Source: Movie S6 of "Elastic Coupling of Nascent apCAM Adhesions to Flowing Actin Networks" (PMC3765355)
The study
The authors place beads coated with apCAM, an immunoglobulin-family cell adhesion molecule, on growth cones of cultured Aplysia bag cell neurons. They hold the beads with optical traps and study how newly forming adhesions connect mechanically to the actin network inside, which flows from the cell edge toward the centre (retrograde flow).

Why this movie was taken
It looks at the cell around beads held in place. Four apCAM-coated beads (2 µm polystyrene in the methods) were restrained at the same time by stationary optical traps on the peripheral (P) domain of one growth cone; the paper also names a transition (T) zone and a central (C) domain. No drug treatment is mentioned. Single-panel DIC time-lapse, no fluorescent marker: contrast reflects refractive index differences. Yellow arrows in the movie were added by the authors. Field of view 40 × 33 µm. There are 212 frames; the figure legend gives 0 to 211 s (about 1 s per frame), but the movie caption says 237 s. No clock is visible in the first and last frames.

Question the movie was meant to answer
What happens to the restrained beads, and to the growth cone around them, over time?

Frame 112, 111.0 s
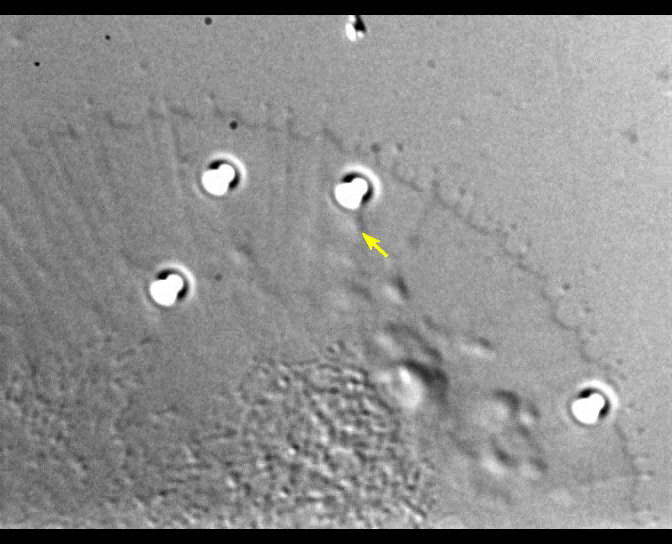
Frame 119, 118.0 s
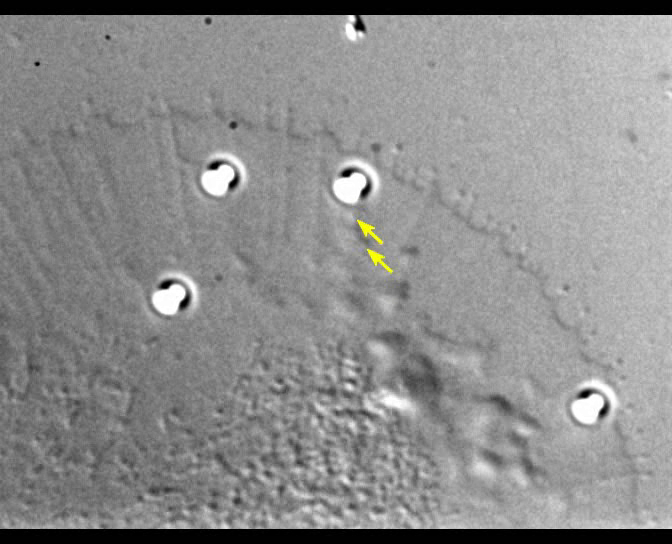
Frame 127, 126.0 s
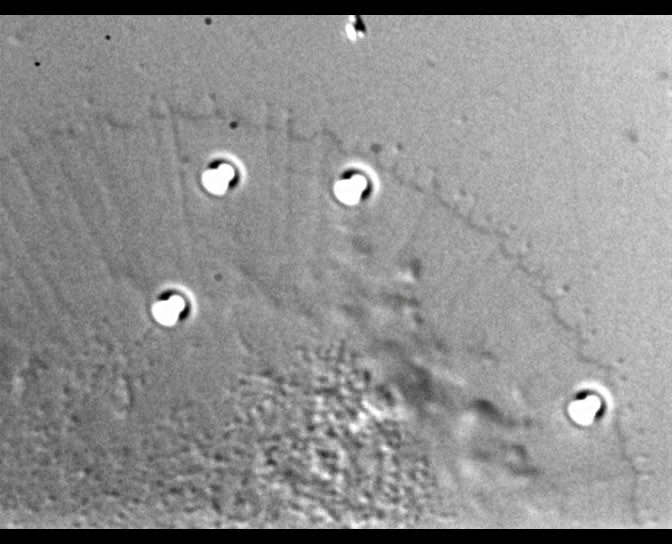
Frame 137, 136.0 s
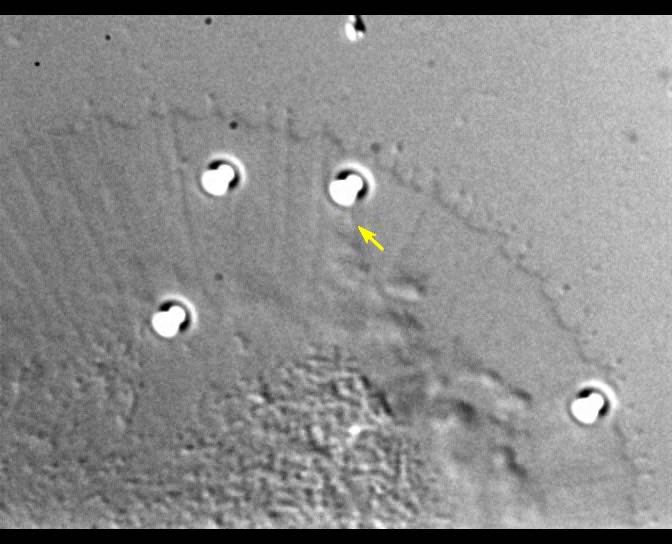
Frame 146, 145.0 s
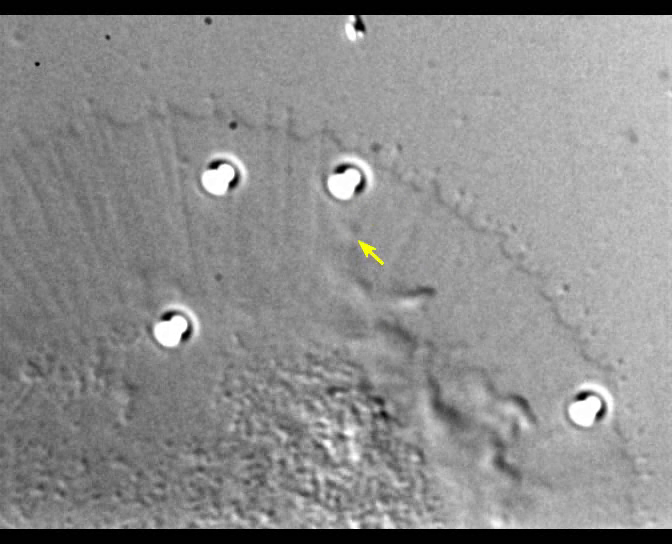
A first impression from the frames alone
A collapsing transition-zone ruffle is followed by a compact, very refractile body that enters the central domain and then vanishes. Seen: the large curved ruffle (about 95-111 s) sinks at the organelle border. A bright focus appears at the same place by about 114-118 s. It can be followed among the organelles at about 120, 126, 132, 138 and 144 s and is gone by 150 s. By my reading of the contact sheets it travels roughly 4 µm in about 25-30 s, so it is at least as fast as the flow markers. The notes treated these remains as disassembling actin, but breaking actin should fade rather than stay compact and bright deeper inside the organelle zone. Inference: the ruffle may have folded over and sealed into a macropinosome-like fluid vacuole that was carried inward and then collapsed or left focus. Ruffle closure with macropinosome formation is established in other cells. If this holds, transition-zone ruffling here would be a route for bulk membrane retrieval, not only actin buckling. The alternative is a resident organelle made bright by the slope of the ruffle.

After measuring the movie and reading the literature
Bright spot is a relay, not one body
In one ruffle collapse in one nerve growth cone, what looked like a single bright swallowed droplet moving inward was several spots that lit up one after another, and a spot was already at the brightest place before the ruffle arrived.

The question was whether a collapsing ruffle in the transition zone of an Aplysia growth cone sealed off a droplet that was then carried among the organelles. No test available here can show fluid uptake: that needs a tracer, membrane label or z-stack, and the one optical proxy, DIC polarity, was inconclusive.

The beginning is real. A large curved ruffle drifts inward, reaches the organelle border, and its bright face condenses into an intense patch by frame 117. Abnormal brightness then appears inside the organelle zone and is mostly gone by frame 150. It lies on the ruffle's path, above quiet frames, and is absent on lines 60 pixels to either side. This happened in 1 of 4 ruffle collapses that I followed, all in two growth cones.

The single travelling body does not survive frame-by-frame inspection. The patch becomes a streak and splits into foci that coexist. The most striking, the round dot of frames 127-143, hardly moves. A bright focus was already within a few pixels of that place at frames 104-123, mostly while the ruffle's face was microns away. The last inward step is a jump as a diffuse patch lights up deeper. The first reader's own refutation conditions, an earlier focus and a discontinuous track, are met, although a three-frame dip leaves the identity of the early and late focus unproven.

The cause of the relay is inferred. The simplest account is a thick actin-rich fold flattening over the organelle margin, its optical slope brightening resident organelles or folds in turn. Several measurements go against a simple version. The bright front stalls at the border before the jump; its dark trailing side moves more slowly and stops near the border; the focus is more persistent than others sampled, both before and after the ruffle arrives. Fragments of the fold entering and breaking down remain a serious alternative. In Movie S3 one ruffle decays into two compact bright foci that fade outside the organelle zone, so a breaking ruffle can look compact. Movie S1 shows ruffles fading, coarsely sampled; S2 does not show the region.

The source paper does not discuss the event. Its Fig. 6C, taken about a minute later, shows dense actin in this flank and little in the central domain. Membrane retrieval at growth cone dorsal ridges is already documented with tracers in Xenopus (PMC3337222). What remains new is not a finding, only one unidentified bright patch at frames 139-143.

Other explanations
(a) Ruffle closure into a macropinosome carried inward, about 6%. For: right place, curved ruffle, endocytosis at Xenopus growth cone dorsal ridges; in frames 144-150 the focus has a dark lower-left side, opposite to ruffle polarity, as a low-index body might; the smooth patch at 139-143. Against: no ring or vacuole outline, no continuous track, a focus there earlier. Uptake is untested.
(b) Fragments of a collapsed actin-rich fold entering and disassembling, about 25%. For: F-actin-rich ruffle zone; S3 ruffle decays into compact bright foci lasting about 12-16 s; the stall and jump and the diffuse patch. Against: S3 foci stayed outside the organelles; a focus was present beforehand; needs several fragments.
(c) Chance organelle brightness only, about 3%. For: fixed windows exceed height 65 about 4% of the time in quiet frames, and I chose the window after seeing the event. Against: the excess is locked to the ruffle path.
(d) Focus change or splice, under 1%.

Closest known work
PMC3337222 (opened, passages read) is the nearest: in Xenopus spinal growth cones, FM dye and dextran show endocytic hot-spots at dorsal ridges, tubules carried centrally at about 10 µm/min, mostly stationary vacuoles, and some compartments vanishing within tens of seconds. Same: dorsal ridges, inward movement, disappearance. Differs: tracer evidence, other species, small vesicles and tubules. Left as new here: nothing established; only an unidentified diffuse patch in one event. 
PMC3281045 (opened, passages read): Aplysia bag cell growth cones, actin flow, filopodial root buckling and intrapodia in the T zone; no ruffle tracking across the border in the passages read. 
PMC5481797 (abstract only): circular dorsal ruffles collapse and close in macropinocytosis. 
PMC3765355 (source, opened): event not described.

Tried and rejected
Brightest-spot tracking first locked on the black movie border and was repeated without it. A brightness threshold alone is not specific: windows exceed height 65 about 4% of the time in quiet frames. DIC polarity as a test for low-index fluid was inconclusive because neighbouring organelles contaminate the flanks. A mean speed match across the border was dropped as evidence for a smooth front because it depends on a stall followed by a jump. Duplicate and focus tests found only the frame 12 splice.

